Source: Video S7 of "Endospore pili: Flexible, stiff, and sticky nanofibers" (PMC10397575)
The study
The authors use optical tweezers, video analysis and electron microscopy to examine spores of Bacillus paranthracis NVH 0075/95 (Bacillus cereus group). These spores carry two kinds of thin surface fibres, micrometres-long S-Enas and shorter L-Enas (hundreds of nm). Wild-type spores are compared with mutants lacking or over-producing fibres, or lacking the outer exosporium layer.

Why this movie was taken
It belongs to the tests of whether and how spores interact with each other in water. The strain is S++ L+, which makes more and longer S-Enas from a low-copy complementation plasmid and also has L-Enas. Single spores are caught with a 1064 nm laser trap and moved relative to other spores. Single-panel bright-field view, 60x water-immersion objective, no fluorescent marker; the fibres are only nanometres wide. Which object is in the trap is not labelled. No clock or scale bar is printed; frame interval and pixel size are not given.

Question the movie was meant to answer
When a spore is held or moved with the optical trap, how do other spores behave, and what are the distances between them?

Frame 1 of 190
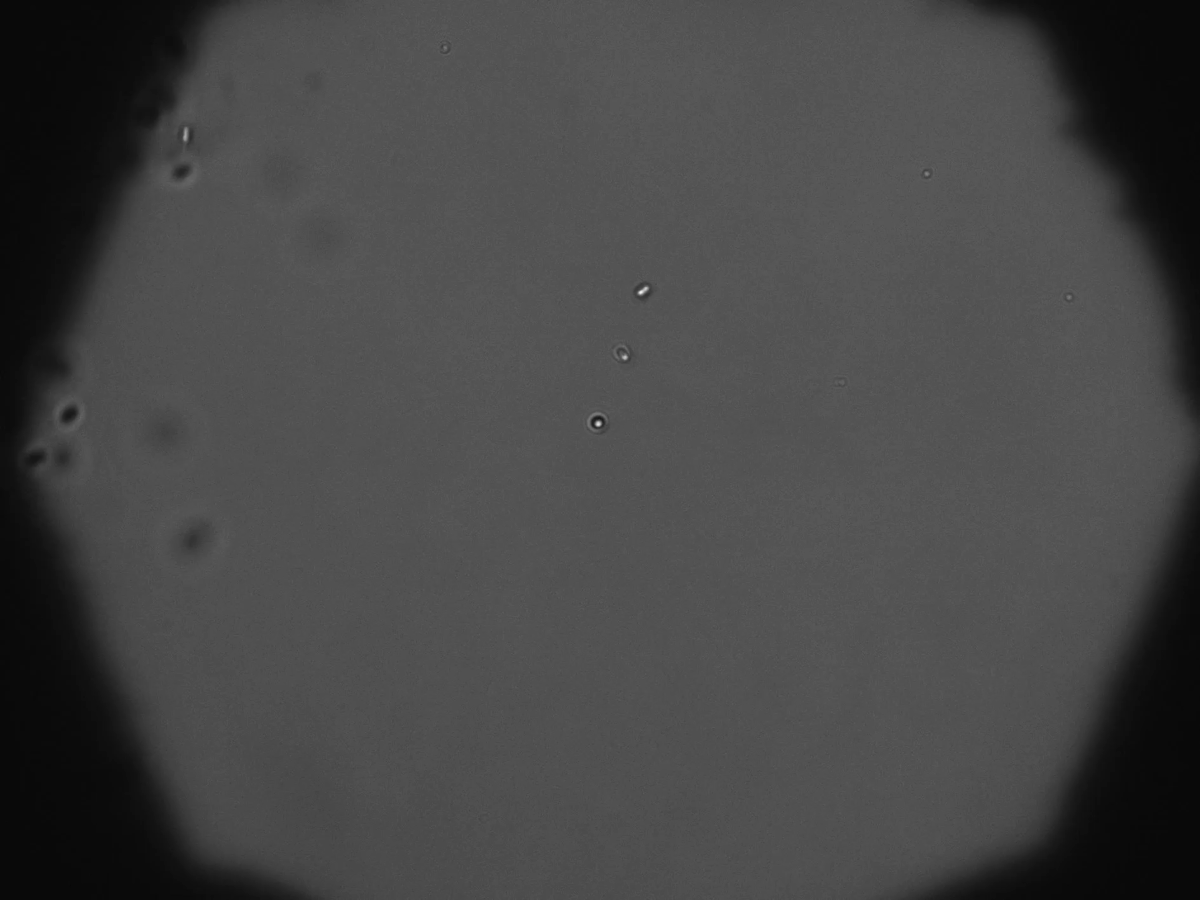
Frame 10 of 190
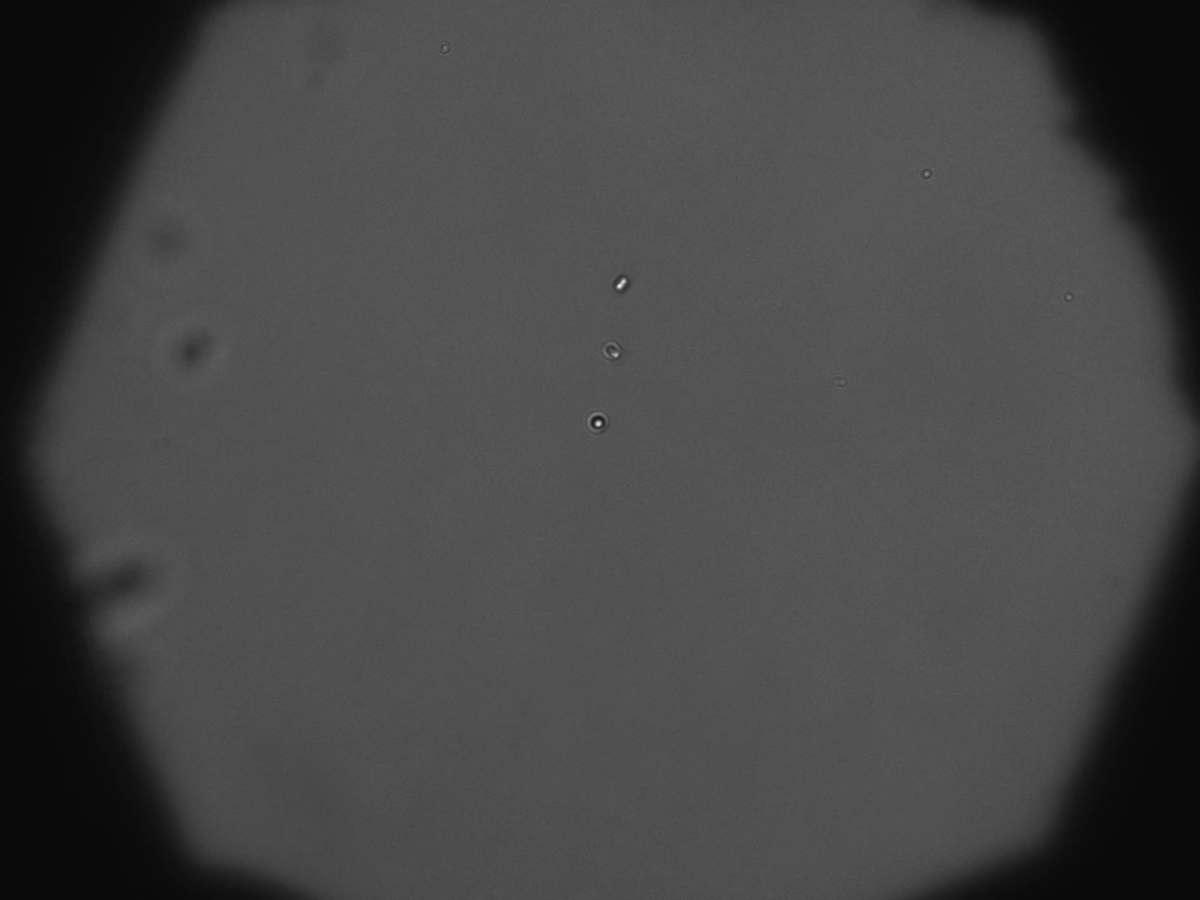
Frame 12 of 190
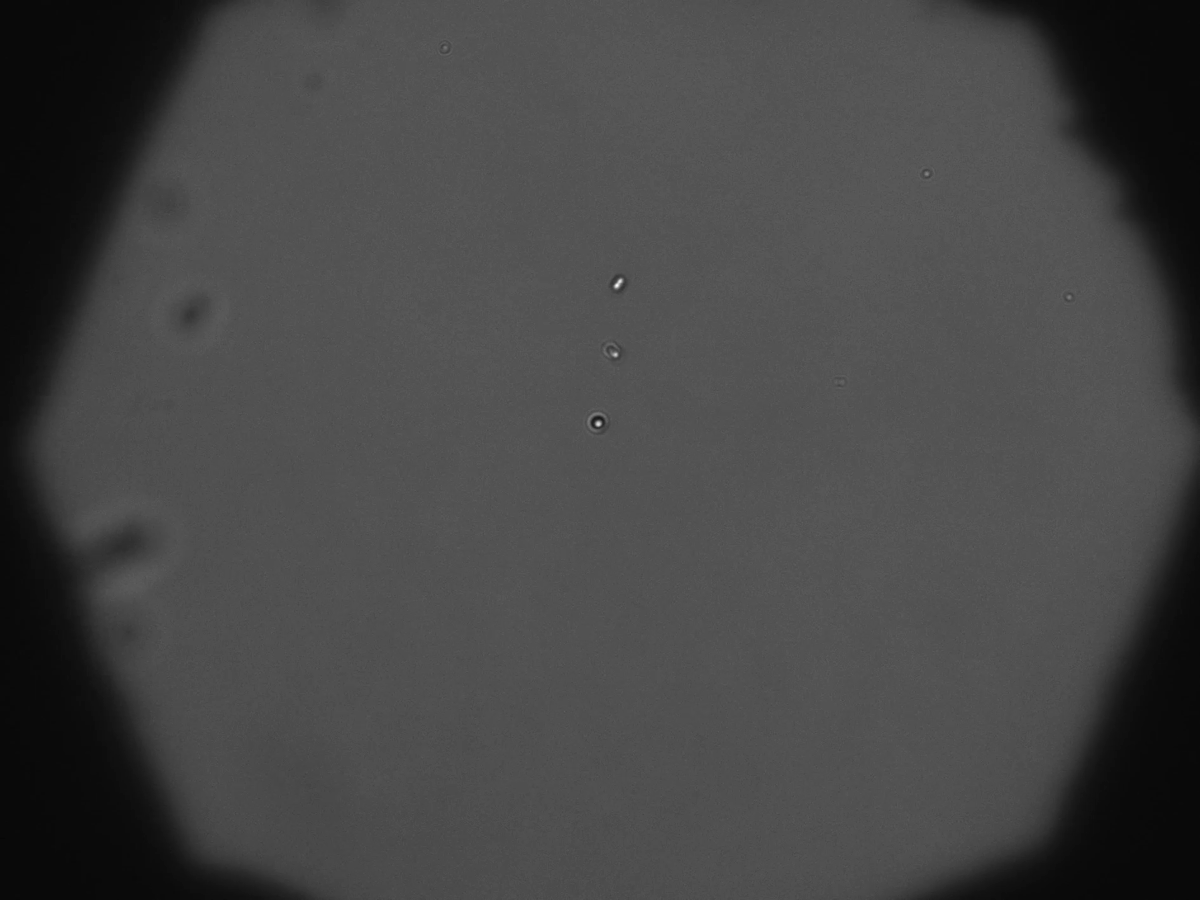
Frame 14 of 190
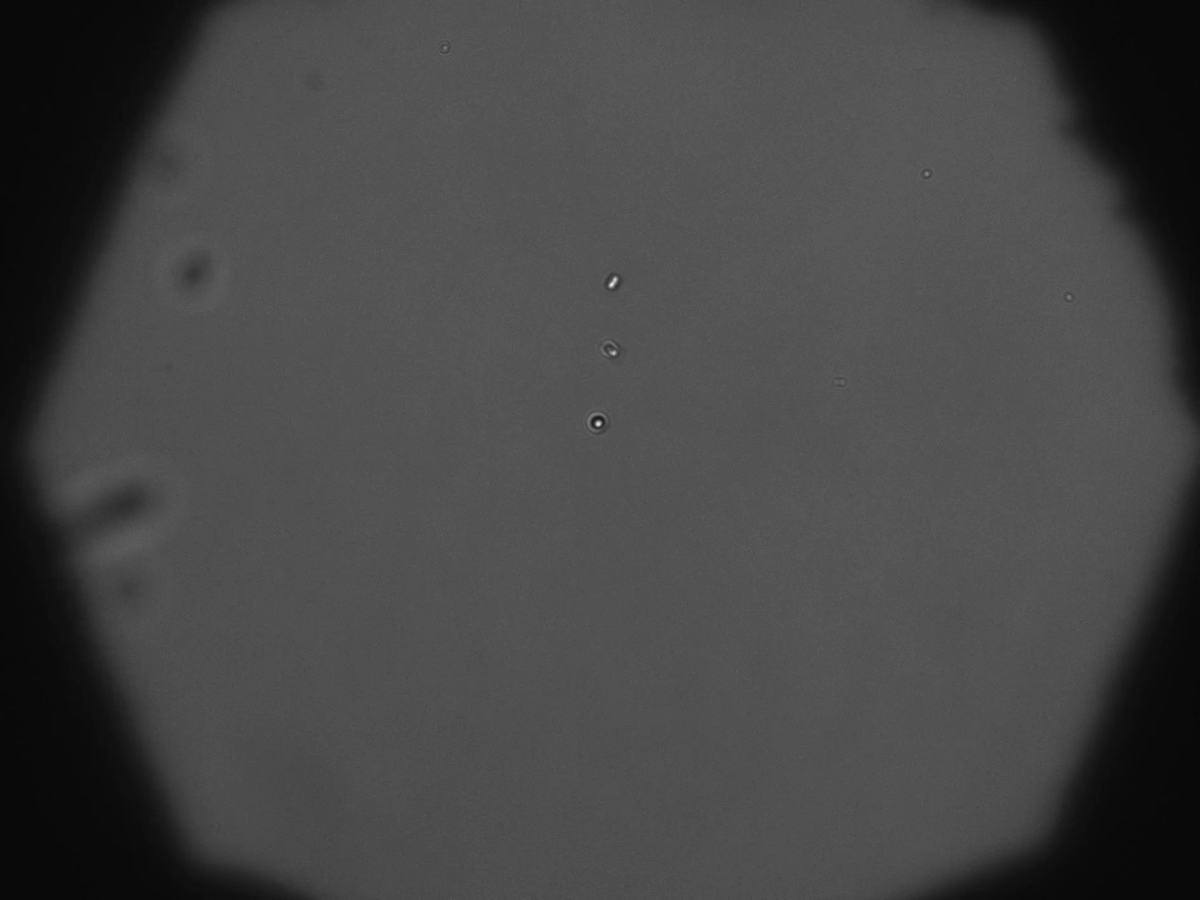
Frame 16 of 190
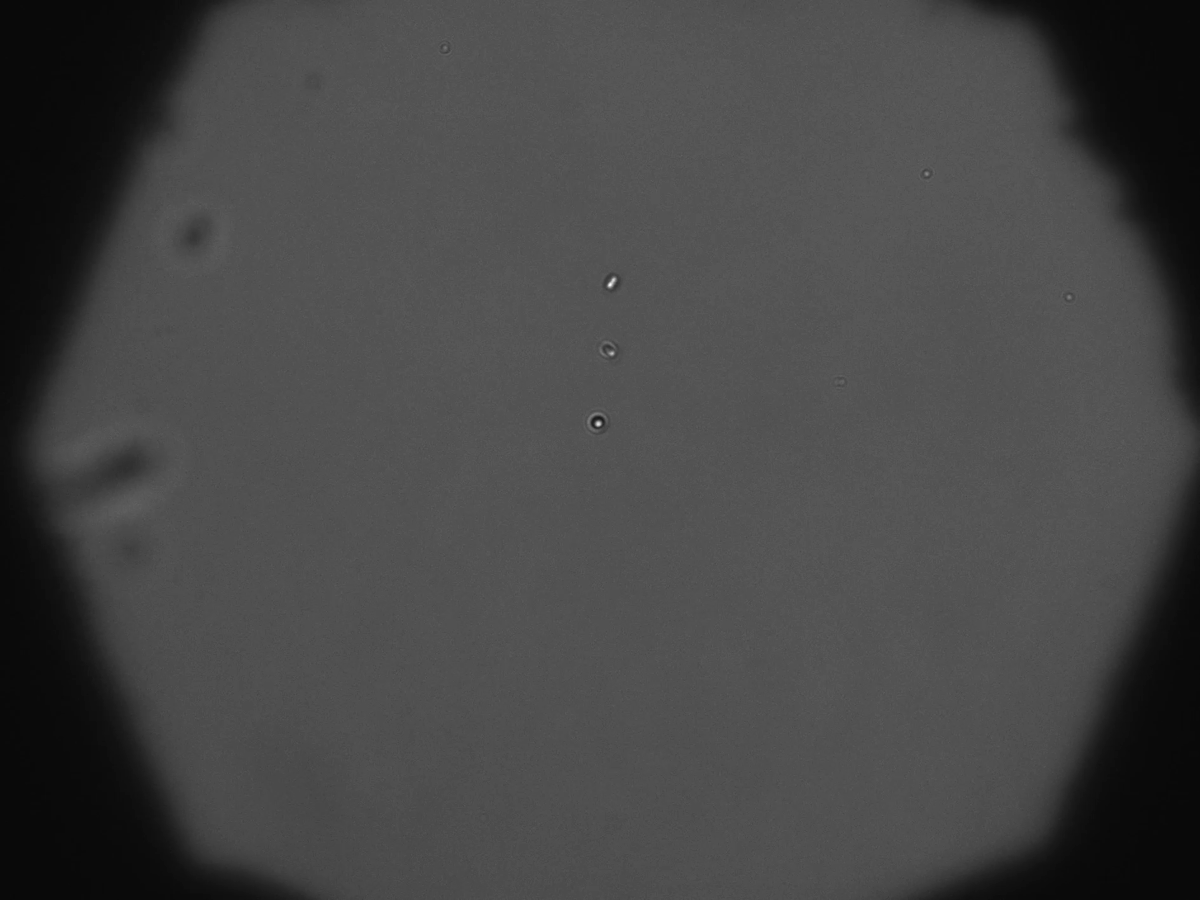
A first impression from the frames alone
Three flow states give a crude, nonlinear force-extension curve for the link. Seen: the row is longest in fast flow, about 12% shorter near the end of the pause, and back to about 93% of its first length when the background moves four to five times more slowly per frame. About two fifths of the lost length returns with roughly a fifth of the original pace. Established: drag scales with speed at this size, and bent or thermally folded tethers stiffen as they are pulled straight. Inference: the link probably gives easily at low load and stiffens when extended, rather than acting as a linear spring. Caveats: the slack state may not have finished relaxing, and frame timing is unknown.

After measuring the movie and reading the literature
Links between spores stretch easily, then stiffen
When a row of fibre-linked spores is towed through water the links lengthen, shrink when towing stops and regain much of the loss under gentle towing, which broadly fits the flexible but hard-to-stretch fibres that the paper had already measured one at a time.

Not tested first: no fibre-less row could be measured, force and depth are uncalibrated, and this movie never returns to fast flow. What follows is a sound observation with an inferred cause.

Three spores, one held by the laser, are towed through water as the stage moves; drag on the two free spores stretches the links between them. The first reader's numbers hold: the row is 140.2 px in fast flow, 123.6 late in the pause and 131.3 in slow flow, with debris moving at 19.2, about 0 and about 4 px per frame.

A linear spring through the two flow states predicts 129 px unloaded; the row reached 123 and was still shrinking. The pause is therefore an upper bound on resting length, not an equilibrium point, and incomplete relaxation only strengthens the nonlinearity. In Video S6, same strain, all three stops also end below the linear prediction: 124.8, 126.3 and 130.4 px against about 134.5 for two links together. That is 4 of 4 stops, in two movies of one strain. In S6 the first link re-extends fully when towing resumes. Tilt alone would need 3-4 µm of depth change, about ten times the Brownian expectation, although a real change in the middle spore's image shows that some tilt or rotation occurs.

The simplest cause is what the paper measured on single wild-type fibres: bendable, hard to stretch, with a soft-then-stiff curve (Fig 4B-C; Fig S7). A rough diffusion-based force scale with published stiffness predicts 65-68 px for the first link in slow flow; 65.0 was seen.

Several measurements go against one simple chain per link. The second link stays at 68.3 px in slow flow where the model predicts 59-62. After the stop, summed recoil is 1.2-1.7 px per frame at link lengths where slow flow implies about 8. Fig S6 shows that these spores are joined by fibre bundles, so several fibres, friction, re-engagement or spore rotation could be involved. S6 could not test recoil at matched length, and its full re-extension argues against lasting change. One of the two jitter checks on frame timing was also uneven. I put dissipative links at about 18%.

The paper does not plot row length against flow, but the mechanics are its own, and flow-stepped pilus extension is known in E. coli (PMC3683016). This is a modest new case of known behaviour.

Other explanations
1. Linear spring: against it, 4 of 4 stops. About 3%.
2. Projection or tilt alone: the middle spore's image changes after the stop (rms radius 6.5 to 4.75 px), so some depth or attitude change is real. Explaining L1 needs about 39 px (3-4 µm); Brownian motion in 22 frames gives about 3.4 px, and focus does not track L1 in slow flow (r 0.08 to -0.17). About 7% as main cause; not excluded as a small contribution.
3. Spore rotation about off-centre anchors: could move centres by several pixels and explain L1's poor recovery and the kinked row. About 25% as a substantial contributor; untested.
4. Hysteresis (new contacts while slack, bundle sliding, internal friction): for, the weak recoil and L1 near 65 px to frame 190 in S7; bundles in Fig S6. Against, full re-extension in S6. S6 recoil (1.1-3.5 px per kept frame, all at L1 of 70 or less) cannot be compared with its slow load at 73.7, so it neither repeats nor refutes the effect. About 20-25% as contributor.
5. Uneven frame timing: middle-spore jitter equal in pause and slow (0.50, 0.52 px²), but the end spore's differs (0.85, 0.45), so not fully excluded.
6. Lost bond or spore: all three spores persist.

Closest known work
PMC10397575 (source, opened): nearest. Same fibre type, soft-to-stiff extension measured directly; differs in one WT fibre pulled by a bead at 100 nm/s.
PMC3683016 (passages opened): E. coli type I pili extend and contract as flow is stepped, with a fast entropic and a slow regime; differs in uncoiling pili and surface-bound cells.
PMC4806873 (passages opened): single Lactococcus pili follow worm-like chain curves.
PMC8619143, PMC12921279: search openings only.
Left as new: flow-driven length changes of S++ spore-to-spore rows, and an untested hint of weak recoil.

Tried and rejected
Held-spore displacement as force gauge: 0.1-0.2 px, not ordered with flow. Depth from focus: qualitative bound only. One chain parameter set for both links: fails for L2. Fig 3E as a still of this row: its spacings are unequal (about 6.6 and 4.6 µm), here near equal. S6 kept frames 26-29 discarded, trackers not locked. S6 recoil at matched length: not reachable. S5 and S- L- as controls: no measurable row. Searches found no flow-stepped spore row, titles and abstracts only.

